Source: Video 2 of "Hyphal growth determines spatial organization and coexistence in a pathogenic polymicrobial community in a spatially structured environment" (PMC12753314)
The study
The authors grow three pathogens often found together in chronically ill lungs, the bacteria Pseudomonas aeruginosa and Staphylococcus aureus and the fungus Candida albicans, on open agarose surfaces and in small microfluidic boxes with alveolus-like dimensions, to test how confinement affects the community.

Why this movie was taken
It is an example of the three-species community in which P. aeruginosa carries a spontaneous mexT frameshift mutation. Loss of mexT is common in clinical isolates and raises motility and pigment secretion; the other movies use the PA01 reference strain or species pairs. Blue is P. aeruginosa (eCFP), green is S. aureus (eGFP), red is C. albicans (dTomato); the grey image appears to be brightfield. Single panel: one square box, 150 µm per side and about 8 µm thick, closed at one end and open at the other to a channel perfused with artificial sputum medium at 37 °C. The open side appears to be at the bottom (not stated). Epifluorescence, 40x, one frame per hour; the printed clock runs from 00:00 to 19:00 hours.

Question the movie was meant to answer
How do the amounts and positions of the three species in the box change over time when P. aeruginosa carries the mexT mutation?

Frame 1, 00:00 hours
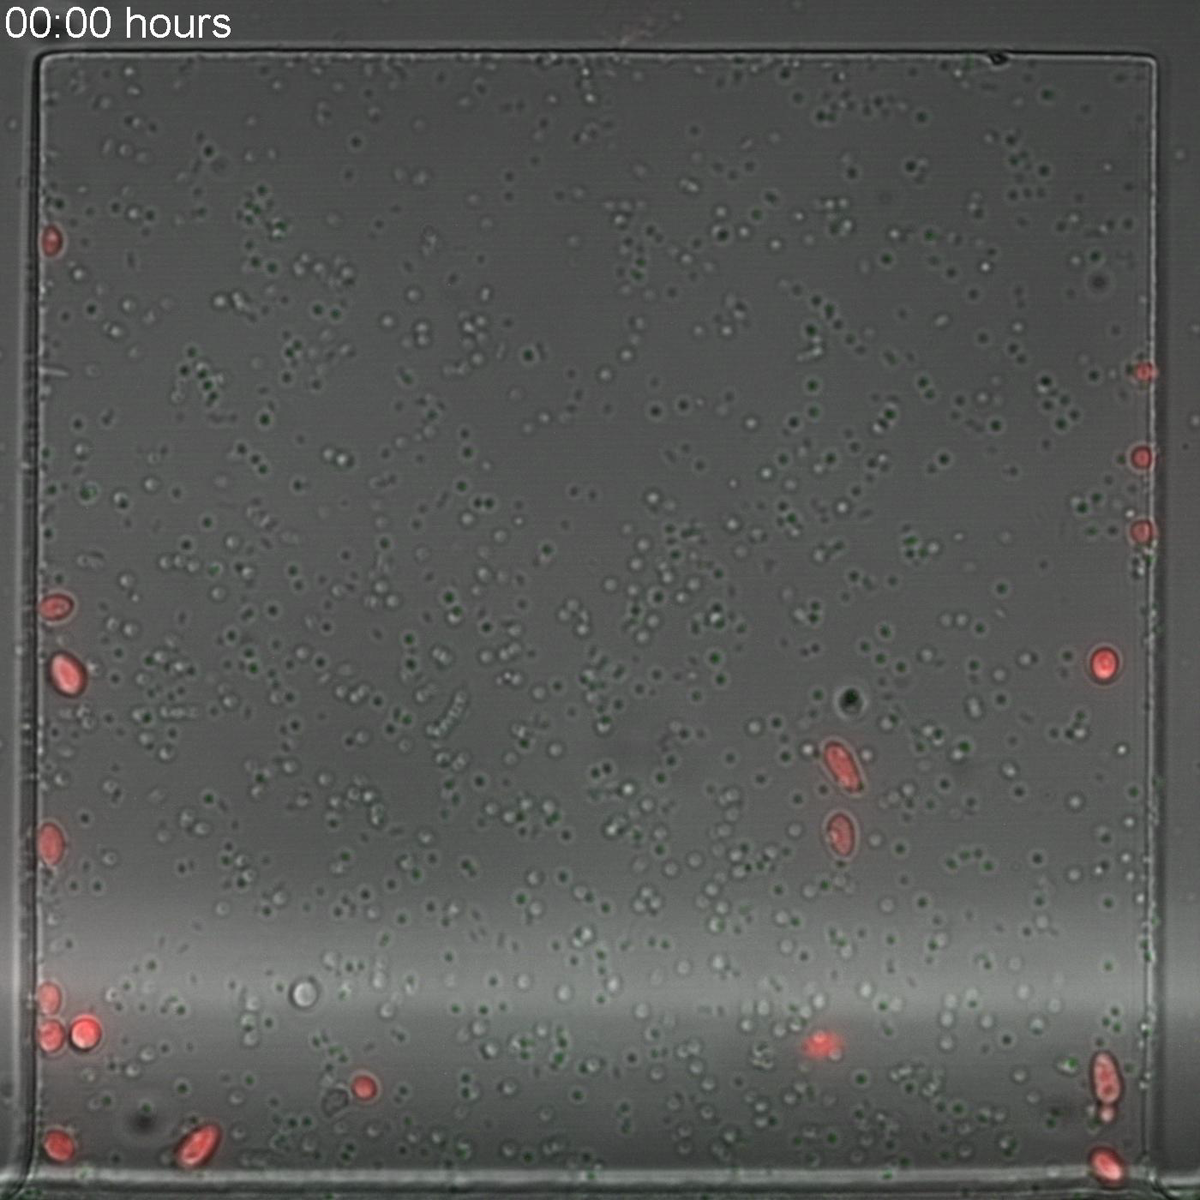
The box is a one-sided pocket in which three species share about 8 µm of depth. Fresh medium reaches them through the open side, mostly by diffusion, so nutrients and oxygen should become scarcer toward the closed end as the population grows. Dividing cells can spill only into the channel, so a lineage persists by growing, holding on to a surface or moving. S. aureus is a non-motile coccus that divides into clusters; C. albicans buds as yeast or, often at 37 °C, extends hyphae; P. aeruginosa is a motile rod. MexT normally activates the MexEF-OprN efflux pump [PMC6154968]. In other work, its loss raises quorum-sensing output, including pigments and exoproducts that can poison staphylococcal respiration [PMC12632269], lyse staphylococci or restrain hyphae. The movie tests whether this mutant displaces its neighbours, and where.

The community is freshly seeded and sparse. Hundreds of small round cells, many with faint eGFP, lie singly, in pairs or in small groups throughout the box, so S. aureus probably starts as the most numerous species. About twenty C. albicans cells carry dTomato, all compact yeasts without hyphae, mostly along the side walls and toward the open side. P. aeruginosa shows no clear eCFP, but dozens of smaller, dimmer, slightly elongated cells without eGFP lie scattered among the cocci up to the closed end and are probably its founders. Some end-on rods may still pass for cocci, so the starting ratio is uncertain.

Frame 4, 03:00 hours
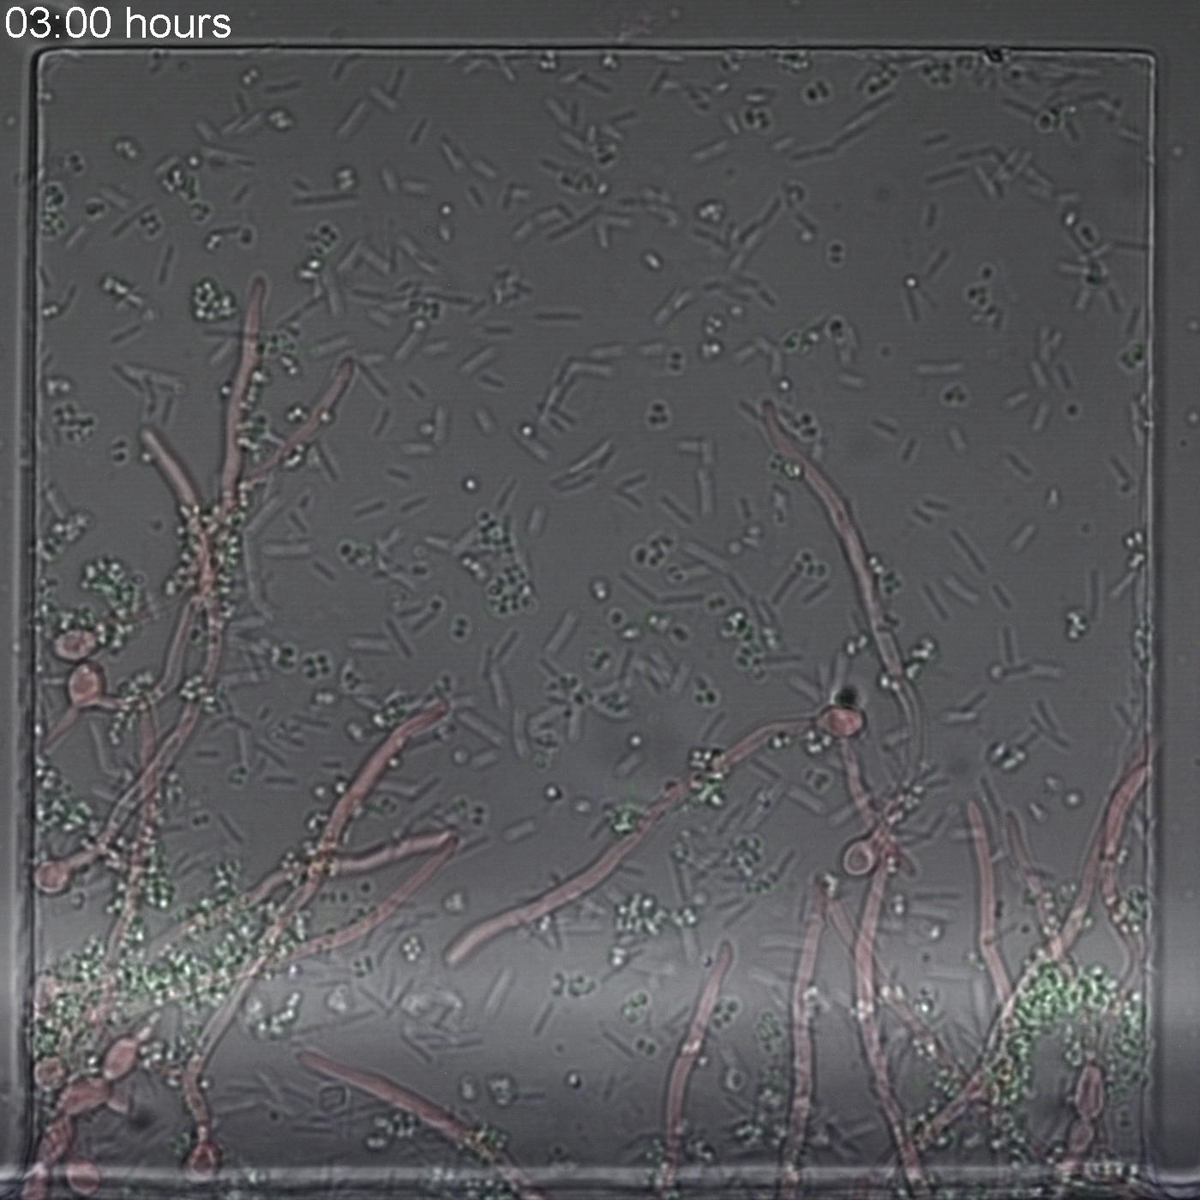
All three species have established, and C. albicans is building a scaffold that S. aureus occupies. The retained yeasts germinate within the first hour; one central hypha then extends about 25–30 µm between 02:00 and 03:00. Other hyphae grow in across the open side, probably from cells in or near the channel. Several loosely held yeasts have left the box.

S. aureus shifts from scattered cells to clusters, and by 03:00 dense eGFP-bearing masses coat hyphae near both open corners. They thicken so abruptly while free cocci thin out that capture probably adds to division; in other work, S. aureus adheres preferentially to the hyphal adhesin Als3 [PMC8650683].

P. aeruginosa founders elongate into recognisable rods by 01:00 and multiply quickly. By 03:00 rods about 4–6 µm long are conspicuous throughout the space between hyphae, up to the closed end, though eCFP remains faint. No species is yet visibly excluded.

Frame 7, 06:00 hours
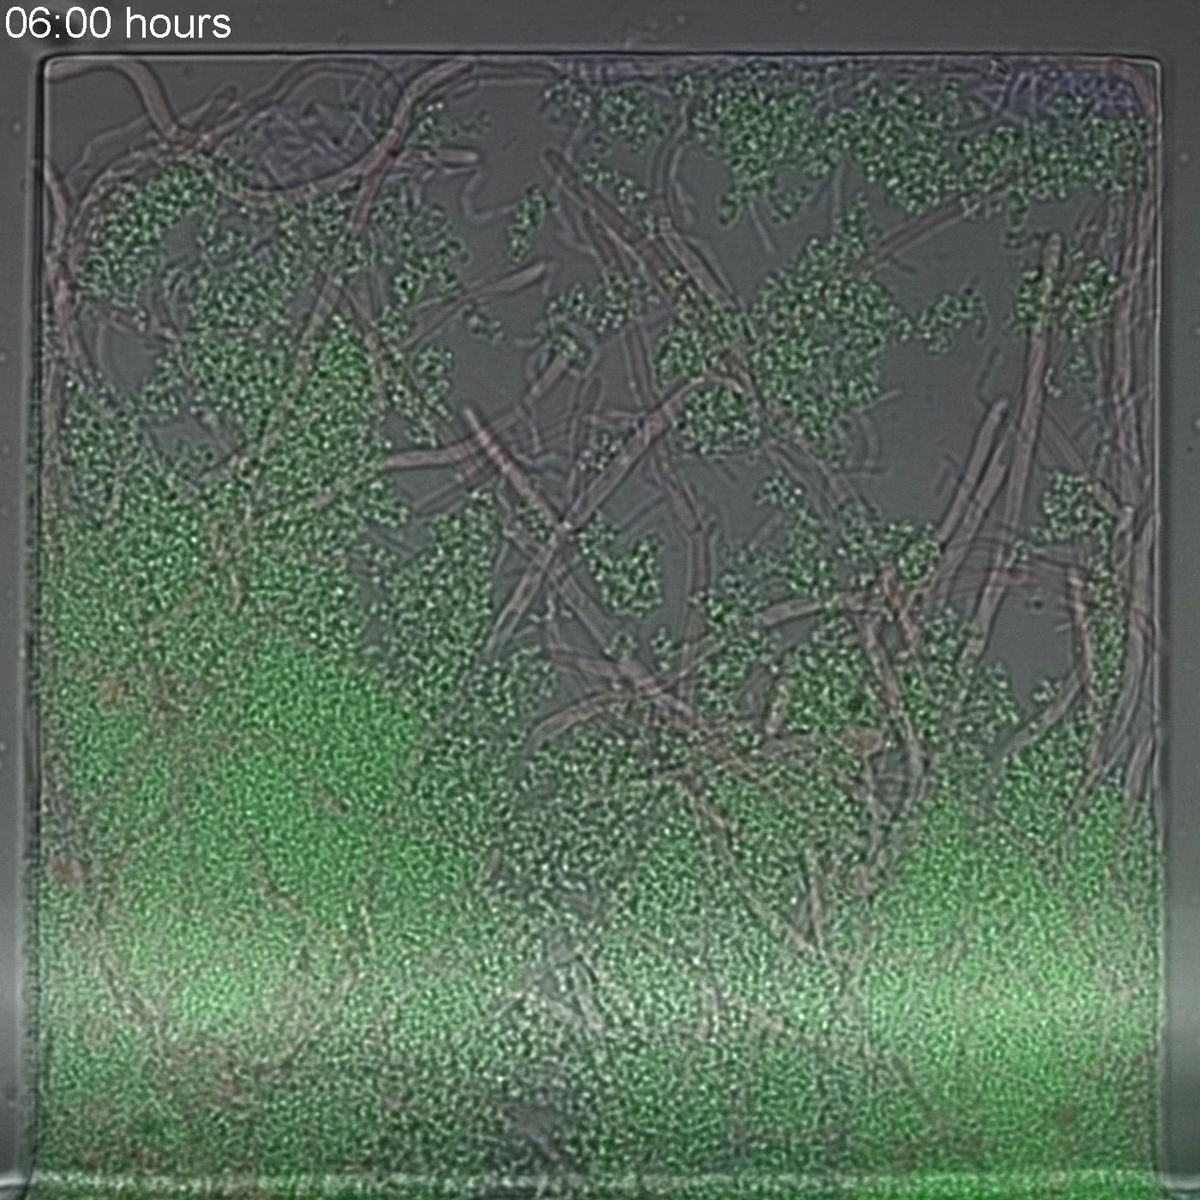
S. aureus is now winning the space, multiplying outward from the hypha-bound masses at the open corners until the two fuse across the mouth at 06:00 and fill roughly the outer half of the box. Its rise from small patches to most of the area in three hours fits a few rounds of division, without needing much further capture. Rising eGFP probably reflects cocci stacking in depth. A second front starts deep inside: cocci settle along the closed wall by 04:00, before hyphae reach that stretch, and grow into a band there by 06:00, while clusters on hyphae expand between. Fresh medium near the opening is therefore not essential for staphylococcal growth at this density.

C. albicans hyphae lengthen and branch, reach the closed wall between 04:00 and 05:00, then bend along it.

P. aeruginosa loses its early spread: free rods thin sharply by 04:00, before S. aureus fills those areas, so dispersal or swimming out is likelier than crowding alone. The rods that stay are clearly longer, many 6–10 µm, so they keep growing while dividing less often or separating late. By 06:00 rods pack against the closed wall and among nearby hyphae, where eCFP becomes visible; this may be a sheltered refuge. The mutant shows no obvious killing of S. aureus yet.

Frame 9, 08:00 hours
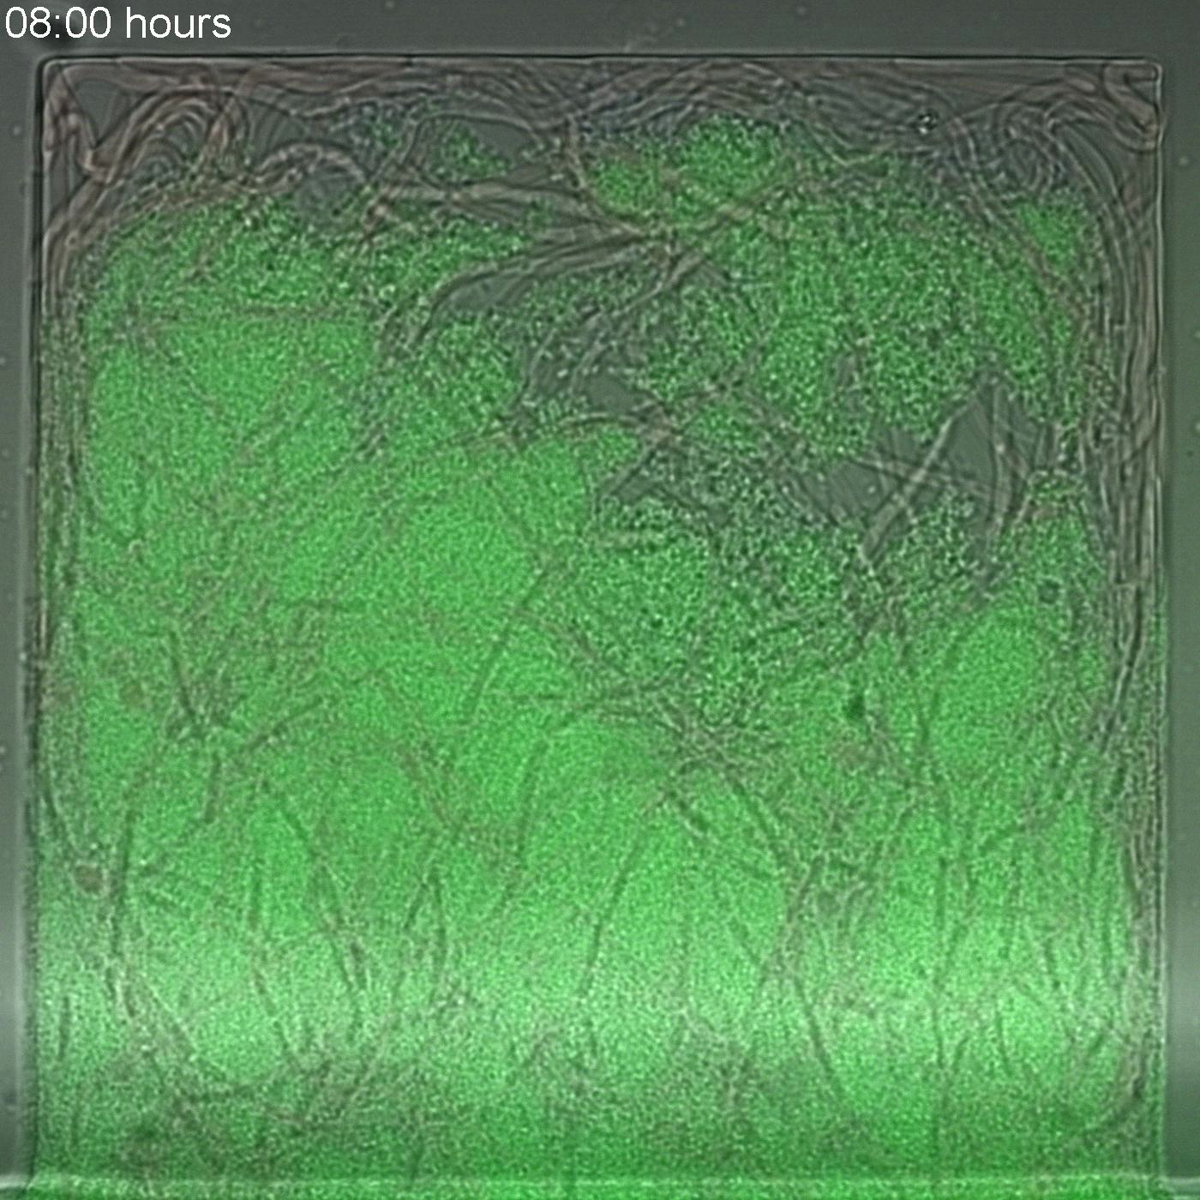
S. aureus has become the dominant occupant, multiplying until its masses merge through most of the box. By 07:00 the outer mass has a confluent, bright front reaching deep along one side, and by 08:00 only scattered gaps remain in the inner half. Single cocci blur into continuous eGFP, so they are probably packing the full depth, although out-of-focus light exaggerates the brightness.

C. albicans holds the margins. Its hyphae keep elongating against walls that stop them, so they bend, coil in the closed corners and bundle along both side walls. Cocci that lay close to the closed wall at 06:00 are now separated from it by this hyphal rim, probably pushed away mechanically: a particle that sat beside the wall is carried about 7 µm inward in the same two hours. Hyphae also persist within the staphylococcal mass, as coccus-free strands.

P. aeruginosa stays mainly near the closed wall. Its eCFP band is clear at 07:00, then breaks into fainter patches at 08:00 as hyphae crowd in, while thin rods remain visible in gaps of the inner half. The refuge is contested rather than lost. Staphylococcal expansion shows no sign of inhibition by the mutant.

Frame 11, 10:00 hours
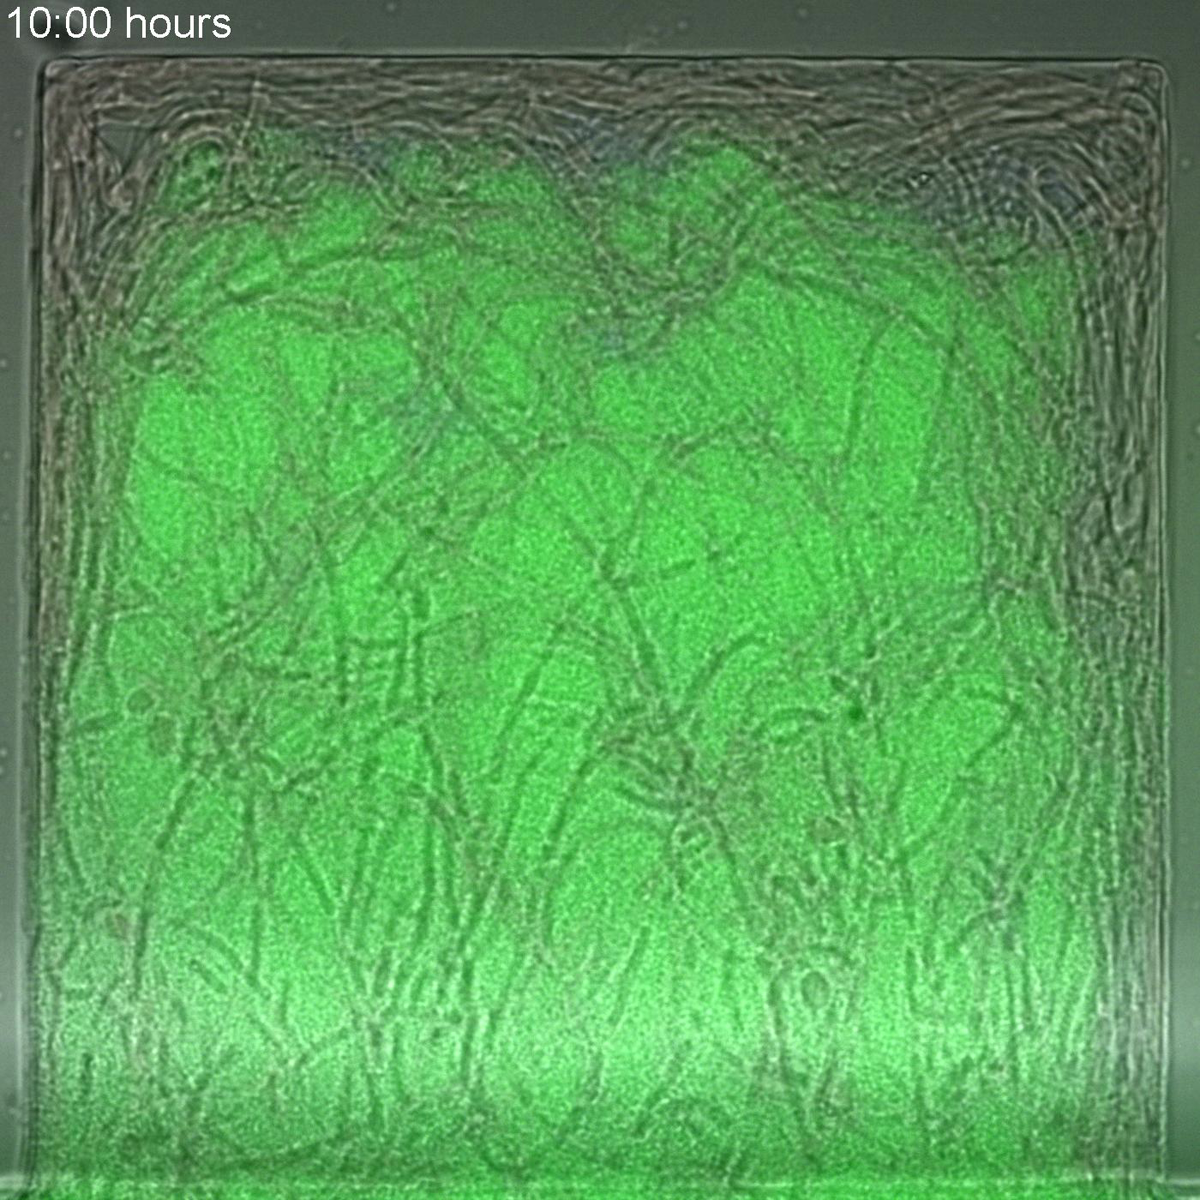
S. aureus closes its last gaps, and its growth now turns into outflow. The inner openings shrink to small pockets by 09:00 and are filled by 10:00, and eGFP becomes more even deep inside. With the box packed, division has to push cells toward the channel, and the mass visibly starts to move: two C. albicans mother cells embedded in it, stationary or nearly so before, drift about 6 µm and 10 µm toward the mouth between 08:00 and 10:00, while a speck fixed to the glass stays put. Space, rather than any visible inhibition, now limits S. aureus.

C. albicans still gains ground in this crowd. Its hyphae pack into a thicker rim along the closed and side walls, probably because stiff, tip-growing filaments can wedge between soft-packed cocci. More curved and parallel hyphae also appear within the mass near the mouth, where nutrients are probably richest.

P. aeruginosa persists, and its eCFP is clearer again by 10:00 among the hyphae at the closed wall, especially near one corner. Small eCFP pockets also survive inside the staphylococcal mass, probably rods trapped as gaps closed. Nothing suggests that the mutant is killing S. aureus.

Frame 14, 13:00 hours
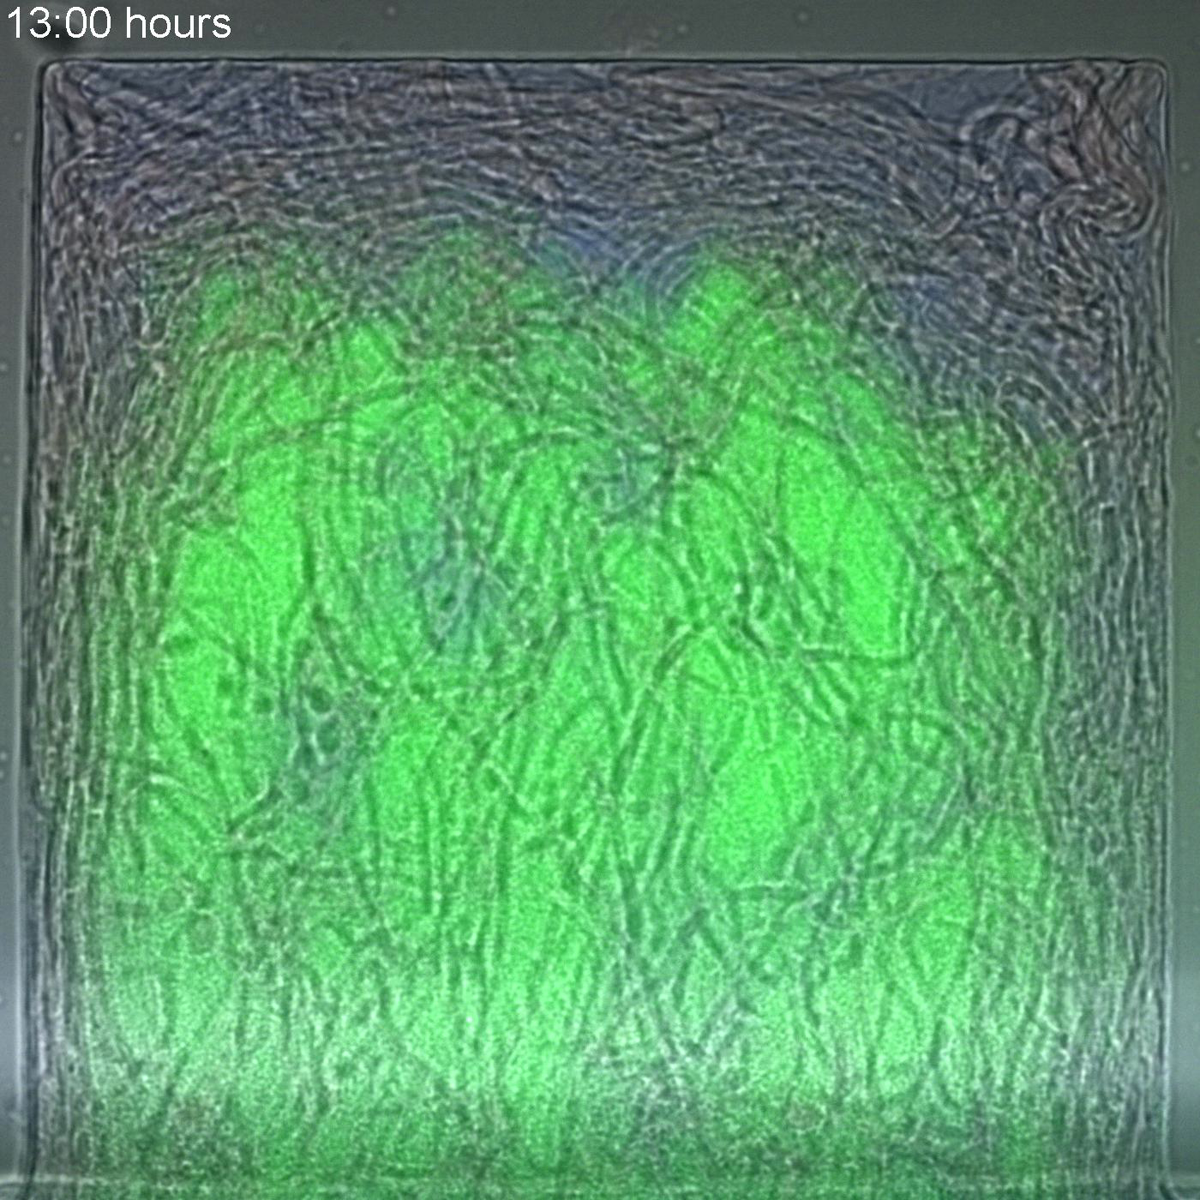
The packed community is now flowing out steadily, fed by growth along its whole length. Texture in the mass moves about 4–7 µm per hour just inside the staphylococcal edge but 10–11 µm per hour near the mouth; speed that rises along the path means cells are being added throughout, not only behind. P. aeruginosa pockets inside the mass travel about 20 µm toward the opening, and the lobed inner edge of S. aureus retreats about 15 µm while roughly keeping its shape. With eGFP still bright, this is mainly displacement rather than visible killing, although slower coccal growth cannot be excluded.

C. albicans thickens its rim along the closed and side walls and adds many hyphae within the mass, increasingly aligned with the flow. A hyphal bundle buckles in one closed corner, as expected of filaments growing under compression.

P. aeruginosa expands too. Its signal spreads through the rim, intensifies in the trapped pockets, and rises at least as much in new patches closer to the mouth. Growth among hyphae and cocci is likely, but secreted pyoverdine could add diffuse fluorescence. Populations anchored at the closed wall now have the advantage, since their growth carries downstream neighbours out.

